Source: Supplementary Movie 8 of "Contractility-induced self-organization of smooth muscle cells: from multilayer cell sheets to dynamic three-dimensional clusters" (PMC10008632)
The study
The authors grow bovine aortic smooth muscle cells (passages 3-10) on flat surfaces, either tissue culture plastic or fibronectin-coated glass, at 40,000, 80,000 or 160,000 cells/cm2. They follow how the cell layer is organised over time by time-lapse imaging, and compare the images with physical models.

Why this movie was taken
It goes with the part of the work that looks at where in a cell layer changes begin, and at local differences in cell density. It is a single grey-scale phase contrast view with no fluorescent marker, so brightness is optical contrast and does not report any protein. No drug treatment is stated. The seeding density and the surface used for this movie are not given. The printed clock runs from 15.00 h to 22.00 h; what its zero refers to is not stated. The 22 frames fit the paper's usual interval of 20 min. Inverted microscope, 10X objective; scale bar 100 µm.

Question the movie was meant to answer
Does the cell layer change over these hours, and if so, where does the change begin and is that place related to local cell density?

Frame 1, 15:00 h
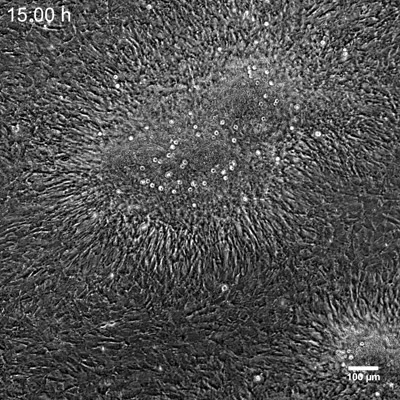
Vascular smooth muscle cells are spindle-shaped and contractile. Actomyosin bundles inside each cell pull on the substrate through integrin adhesions and on neighbouring cells through cadherin junctions, so a confluent layer is a sheet under tension, held in place by its attachment to the matrix. Where cells crowd, traction between cells may outcompete adhesion to the surface. The experiment asks whether this balance fails somewhere, and whether local density sets the place.

At 15.00 h the sheet is continuous, with no gap visible, but it is already uneven. In a broad central territory several hundred micrometres across, single spindles can no longer be made out and the texture is fine and grainy, which probably means that cells are tightly packed, steeply tilted or piled on one another; a layer lifted out of focus could look similar. Around it, elongated cells point toward the centre like spokes, as expected if the crowded region pulls on its surroundings, though cell migration or earlier crowding could also align them. A smaller focus near one corner has the same pattern. Between them, cells lie flatter and less ordered. Small round cells dot the central territory and are probably loosely attached, dying or dividing; one frame cannot distinguish these.

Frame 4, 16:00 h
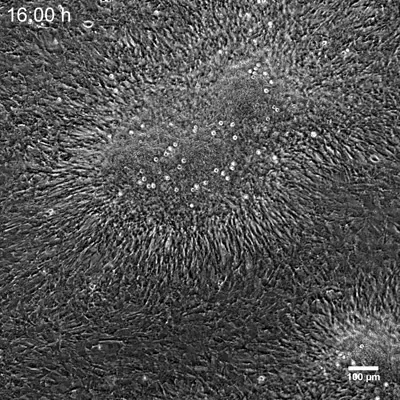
The sheet is still holding. Over this hour it opens no gap and detaches nowhere, so adhesion to the substrate and between cells still balances the pull of the actomyosin. The crowded territory and the smaller corner focus stay in place, and so do their spokes of elongated cells, so the pattern is a lasting organisation and not a brief contraction. Along the right flank of the main territory the spokes look slightly more distinct, which may mean that alignment is still building there.

A few round cells at the territory's margin move inward, by roughly 10 to 30 µm, but the layer beneath shifts by no more than about 5 µm on any flank. They are therefore probably moving over the sheet and are not simply carried by it, and others barely move or shift sideways, so a collective inward flow is not supported. Many round cells can be followed through the whole hour, still round and close to the same neighbours. That makes division less likely for most of them and favours loosely attached or dying cells resting on the sheet.

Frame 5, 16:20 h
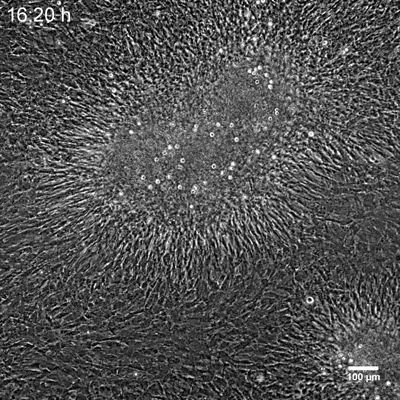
The layer is still intact, with no gap or detached edge, and it hardly moves: cells of the flanks and of the crowded interior shift by no more than about 3 µm in these 20 min, so adhesion still balances the actomyosin pull. Spokes stand out more clearly along the upper-left and right flanks and around the corner focus, the crowded interior looks smoother, and faint streaks along its upper edge have faded. Contrast sharpens in the flatter region as well, so a small focus shift explains these changes better than new alignment, packing or tilting. Whether the spokes are still being drawn into line therefore stays open.

Round cells give a modest clue to movement. Several in the upper cluster and a bright one on the right flank move roughly 5 to 15 µm inward, while others stay put or drift sideways. Since the layer beneath stays nearly still, these are probably loosely attached cells rolling or crawling over the sheet, and coordinated flow remains unproven.

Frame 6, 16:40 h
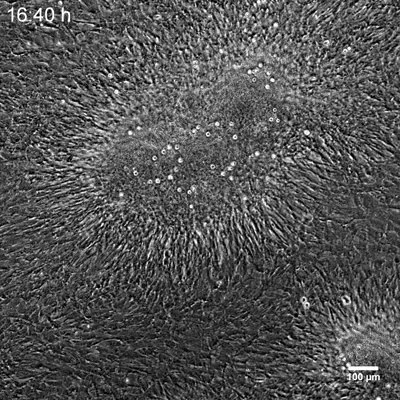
The sheet stays attached, with no gap or free edge, and the crowded territory has not measurably compacted: its layer still shifts by no more than about 3 µm in 20 min. Its upper-right lobe reads again as a darker, smooth patch bounded by a paler, curved upper margin, and the corner focus has a similar pale rim. Both looked this way between 15:00 and 16:00, and texture has softened across the field, so the earlier focus has probably returned and the patch is no evidence of new thickening. Among the right-flank spokes, narrow smooth strips now separate some of the elongated cells, possibly because those cells are being stretched or losing contact with their neighbours.

Round cells still do not move as a group: the bright one on the right flank comes roughly 15 µm further in, while those in the interior shift in mixed directions.

Near the corner focus, one large round cell is replaced at almost the same spot by two smaller, touching ones, probably a completed division. Another large round cell appears nearby, perhaps entering mitosis. Some cells are therefore probably still proliferating in the less crowded region between the foci.

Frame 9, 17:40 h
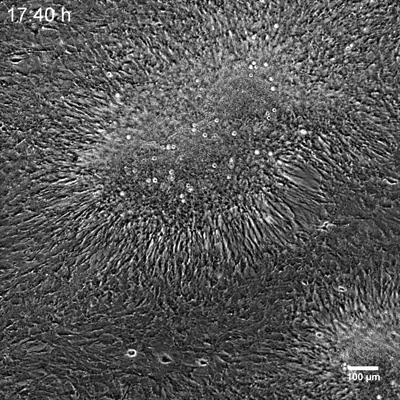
The sheet shows its first local weakness, on the right flank where the spokes leave the crowded territory. By 17:00 h, within 20 min, a smooth, low-texture patch roughly 150 µm long opens between elongated cells there; by 17:40 h it is slightly longer and a second, fainter one lies below it. Thin parallel strands still span both and the floor keeps some texture, so the layer is probably stretched and thinning, with some cells losing substrate adhesion; an open hole is not proven. The strands' inner ends and nearby round cells shift roughly 10 to 25 µm inward while the layer on the other flanks stays nearly still, as expected if actomyosin in the crowded side pulls harder than adhesions there can hold. The site is the boundary between crowded and flatter cells, so a steep density gradient may matter more than peak density.

Elsewhere the sheet holds. Just outside the patch, a round cell becomes two-lobed, then spreads, probably a division. The pair near the corner focus has flattened back into the layer, supporting the earlier reading. Newly rounded cells in the flatter region may be entering mitosis.

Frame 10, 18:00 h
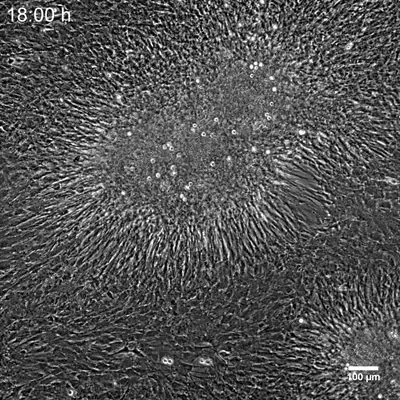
The weak zone on the right flank persists and probably widens a little. Smooth, low-texture areas now separate its strands more clearly toward the lower end, while elongated cells still bridge it. Neighbouring round cells on the crowded side move roughly 5 to 15 µm inward, consistent with continued actomyosin pull on a partly released layer. The outer margin looks more distinct, but a fully open hole is still unproven, and the remaining flanks hold.

The crowded interior now has a more even grain, and its pale curved margin has largely faded. Contrast sharpens across the whole field at the same time, as at 16:20, so this is probably another focus shift and not a change in packing.

In the flatter region below, two rounded cells have each become a touching pair, so both probably completed division, as suspected. A third has lost its round shape without resolvable daughters. The sheet opens no gap around them, so mitotic rounding alone does not appear to break it.

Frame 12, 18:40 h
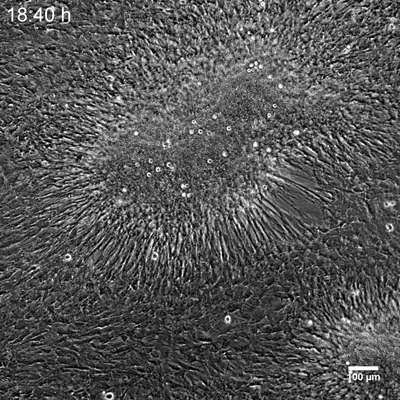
The weak zone on the right flank is now probably tearing. Two smooth, almost featureless areas, the lower roughly 200 µm long and under 100 µm wide, lie on either side of a taut bundle of cells that still bridges them. The layer at the bundle's inner end has moved roughly 10 to 20 µm toward the crowded territory while its outer end shifts only a few micrometres, so the remaining cells are probably being stretched as substrate adhesions fail on the inner side. Bare substrate is likely, but a very thin cell layer could look similar.

The inward movement is concentrated behind this weak zone: the crowded side next to it shifts about 10 µm, while the left and lower flanks come in by only about 5 µm or less. The flanks move in different directions, which argues against image drift, and slight compaction is possible, but the pull is clearly uneven. The pale upper margin returns with another contrast change, so it does not prove thickening.

Both daughter pairs have flattened by 18:20. New cells have rounded up, one among the lower spokes, without opening a gap there.

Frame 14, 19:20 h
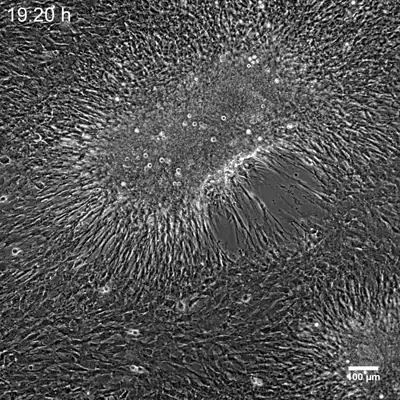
The sheet has now torn, and the crowded territory is recoiling from the break. By 19:00 h a second opening appears in the lower-right spokes, 100-150 µm from the edge of the first; by 19:20 h the larger gap is roughly 250 µm long. Its flat floor, dotted with small specks that may be remnants of detached cells, makes bare substrate much likelier than a thinned layer. Cells on the freed inner edge bunch into a bright, probably thickened ridge, as expected once adhesion fails and actomyosin tension shortens them. Strands still tether it to the outer margin, which barely moves, so release is mainly from the inner side.

Cells near the tear move about 45 µm away from it, some 30 µm of this in the last 20 min, while those on the far side shift only about 5-15 µm. The slow, uneven inward drift of 18:40 has become a one-sided recoil, with the other flanks still holding. The second opening formed well away from the rounded cell in the lower spokes, favouring tension spreading along the boundary over mitotic damage.

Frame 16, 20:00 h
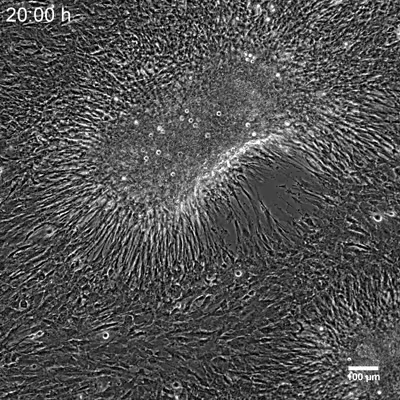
The crowded territory keeps drawing away from the tear, but more slowly, and the break spreads little: its smooth, bare floor grows by only about a fifth. Cells near the tear move roughly 25 µm away from it in 40 min, against about 45 µm before, and some on the far margin hardly move. Farther inside, toward the left, the slowing is slight, about 10 µm against 12 µm. The edge is therefore probably being restrained by the tethering strands and far-side adhesions; how much tension is left cannot be read from this.

The bright ridge becomes smoother and reaches farther along the boundary at both ends. Cells there are probably shortening and piling up beside the gap, though no new opening appears under the extended ends.

Elongated cells now fan over more of the ground between ridge and gap, and the smaller opening is partly occupied. Cells may be spreading onto the exposed substrate, or strands may be shifting sideways and being drawn out as the ridge recedes.

Pairs in the flatter region have flattened and other cells have rounded, so division probably continues there without new gaps. The corner focus holds.

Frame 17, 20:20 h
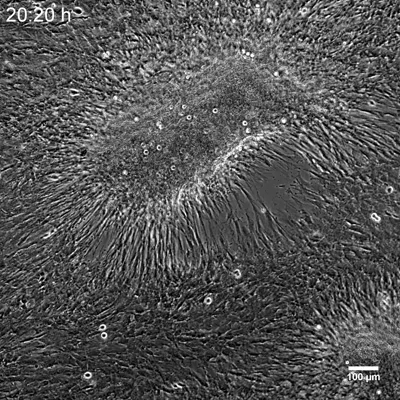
The crowded territory keeps contracting away from the tear, slightly faster than in the previous 20 min, and its boundary is probably weakening in two further places. A smooth, low-texture patch, roughly 100 µm long, appears among the lower-left spokes, with thin strands beside and across it, and a similar but fainter strip opens among the right-flank spokes above the tear. Cells beside the tear move about 15 µm inward and the layer behind those upper right-flank spokes moves about 14 µm, twice its earlier pace, while the far upper-left margin barely moves. Unloading at the tear may shift tension onto neighbouring adhesions, though bare substrate is not proven in either new patch.

At the original tear, the ridge recedes and the strands behind it lie over more smooth ground, the bare floor growing by roughly half, favouring drawn-out tethers over resealing. The darker interior and its upper streaks may reflect compaction, but focus has shifted too.

In the flatter region, one round cell becomes two and another two-lobed, probably dividing, without opening gaps nearby. The corner focus holds.

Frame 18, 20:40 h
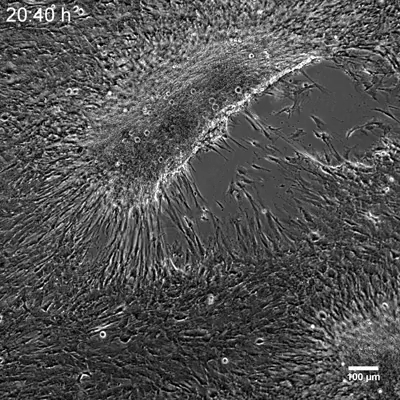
The tear has suddenly run along the boundary, and the crowded territory has recoiled faster than at any time so far. Within 20 min the right-flank spokes give way, where a smooth strip had appeared at 20:20, joining the old gap to broad new bare ground, and the bright ridge lengthens from roughly 450 to 700 µm. Round cells near its upper end move about 100 µm or more away from the gap, those deeper in about 50-75 µm, and those at the far left margin only about 25 µm. The slower recoil of 20:00 thus did not mean that tension was spent; as tethers fail, load probably shifts to their neighbours in a cascade.

Most tethers are now short stubs on the ridge, while isolated spindle and branched cells stay behind on the substrate. There, cell-cell links probably failed before adhesion to the surface. Part of the outer margin also gathers into a bright, curved rim, so it too is under tension.

Cells behind the ridge now form streaks parallel to it, probably from compression or realigned tension. The lower-left spokes still tether the territory, but the smooth ground between them widens, and bare ground also opens among the lower spokes below the ridge's end. The corner focus holds.

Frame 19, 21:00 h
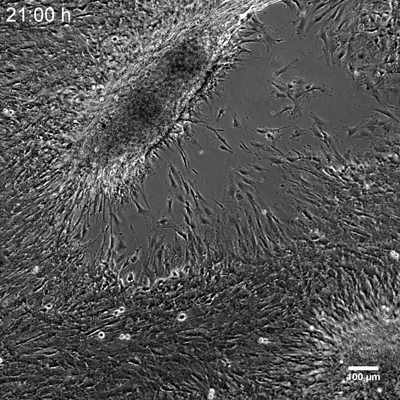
The tear has now broken through the lower spokes as well and run out of view at its upper end, so the crowded territory is held mainly along its upper and left flanks. Its freed edge recoils roughly 120-200 µm in 20 min, at least as fast as before. The lower spokes that held at 20:40 have parted above the flatter cells, as expected if the weakening at 20:20 was real and load passed to neighbouring tethers.

The territory narrows into a band with two dark cores, and streaks of cells run along its far side; it is probably thickening under its own actomyosin contraction, though focus may deepen the contrast. Its smooth, bright ridge becomes a dark crease fringed with short cells, perhaps a rolled or folded edge carrying snapped tethers.

Many single cells stay spread where the sheet peeled away, so their substrate adhesions outlasted their links to it. The outer margin's curved rim has relaxed, while bright round cells line the newly torn lower margin. The corner focus holds.

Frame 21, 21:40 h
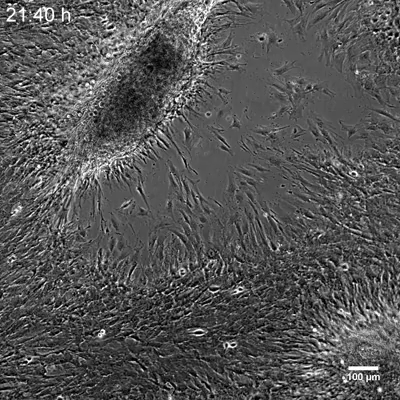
The crowded territory keeps contracting toward its attached upper and left flanks, but more slowly. Its freed upper edge recoils roughly 60-100 µm in the first 20 min and 50-75 µm in the next; the middle barely moves at first, then retreats about 30-40 µm, and the interior speeds up with it. Remaining adhesions probably yield unevenly. Far-side round cells shift only about 20-30 µm, so that flank still holds.

The tear edges farther left through the lower spokes as the ridge lifts off them. Along the freed edge, cells form a long fringe; one tether keeps its outer tip fixed while its base recedes, favouring stretching, though cells may also be spreading outward. The two dark cores draw somewhat closer together and the ground between them darkens, but they remain separate, probably a single cell mass compacting around two dense centres, though contrast still wavers. The crease has mostly broken into a granular margin, so a rolled edge looks less certain.

Left-behind cells barely move. Round cells along the lower margin have mostly flattened, probably respreading, and division continues without new gaps. The corner focus holds.

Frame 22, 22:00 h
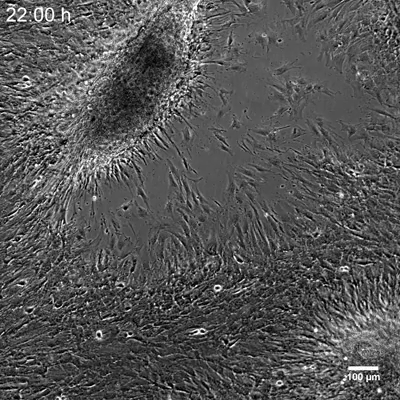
The crowded territory is settling against its remaining attachments, though not evenly. Its freed upper edge still recoils roughly 30-40 µm, the middle about 10-20 µm, and the lower margin hardly moves. The tear gains little ground at its left end, where dense spokes still tether the mass, so tension and remaining adhesions are probably nearing balance there. After the temporary slowing at 20:00, this may not be final.

One lower tether looks shorter and now carries a bright round cell, perhaps one losing its adhesions. Left-behind cells mostly stay put, with no clear resealing. In the flatter region, one bright elongated cell becomes two-lobed and an oval one rounds up, probably dividing; the corner focus holds.

Overall, failure began at the crowded territory's boundary, not at its centre or the division sites. That links it to uneven apparent density, but density was not measured, and the intact corner focus shows that crowding alone did not guarantee tearing within these hours.

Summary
Vascular smooth muscle cells pull on one another and on their substrate, probably through actomyosin linked to N-cadherin contacts [PMC6737968] and integrin adhesions. At 15:00 h the sheet is continuous, with an apparently crowded territory ringed by inward-pointing elongated cells and a similar, smaller focus near one corner. For nearly two hours the layer barely moves. A weak patch roughly 150 µm long appears on the right flank by 17:00, and the crowded side next to it creeps inward while other flanks hardly shift. By 19:00 to 19:20 the sheet has torn there and at a second point nearby, and the freed edge bunches into a ridge and recoils by about 30 µm in 20 min. Recoil slows to about 11 µm by 20:00 and picks up slightly by 20:20 as new weak patches appear. By 20:40 more spokes have failed and cells near the edge retreat by about 100 µm or more in 20 min. The lower spokes part by 21:00. The territory then contracts toward its remaining upper and left attachments into a dark, probably thickened mass with two cores, slowing by 22:00. Single cells stay spread on the exposed substrate, and the flatter sheet remains attached.

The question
The layer clearly changes: a continuous sheet tears, and part of it retracts into a compact mass (15:00, 19:20, 20:40 and 22:00). The first visible failure lies on the right flank of the crowded territory, where its spokes meet flatter cells (17:00, open by 19:00 to 19:20), rather than at its centre. Later weak patches, at 20:20, also lie among the spokes. The movie answers the link to density only partly. The site fits a steep drop in cell density, but cells were not counted, and tilting, piling or focus also affect texture. In the first hour the right-flank spokes were no less aligned or textured than the rest of the ring, most of the boundary held at first and the corner focus never tore, so neither apparent crowding nor early appearance predicts the exact place. This is one field, and earlier hours are unseen.

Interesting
Failure is stepwise: recoil slows at 20:00, then accelerates through 20:20 to 20:40 as more spokes part. Stretched epithelial monolayers also crack with alternating rapid runs and pauses [PMC11525174]. Load passing between tethers could explain this, as could renewed contraction. The rhythm is clear, the cause only probable. Traction microscopy, laser cutting of single tethers and myosin inhibition would test it.

Spindle and branched cells remain where the sheet peeled away (20:40 to 22:00), though elsewhere the floor is bare. Some cells may have stronger substrate adhesion or weaker junctions, or may have formed a lower layer. Their persistence is clear, the reason a guess. Sparse labelling, confocal stacks, and vinculin and N-cadherin staining could separate these.

Probable divisions occur in the flatter region, without gaps opening around them. Crowding or tension may limit division inside the territory, but its many round cells and poor resolution could hide it, so confidence is low. EdU and phospho-histone H3 mapped against nuclear density would test this.

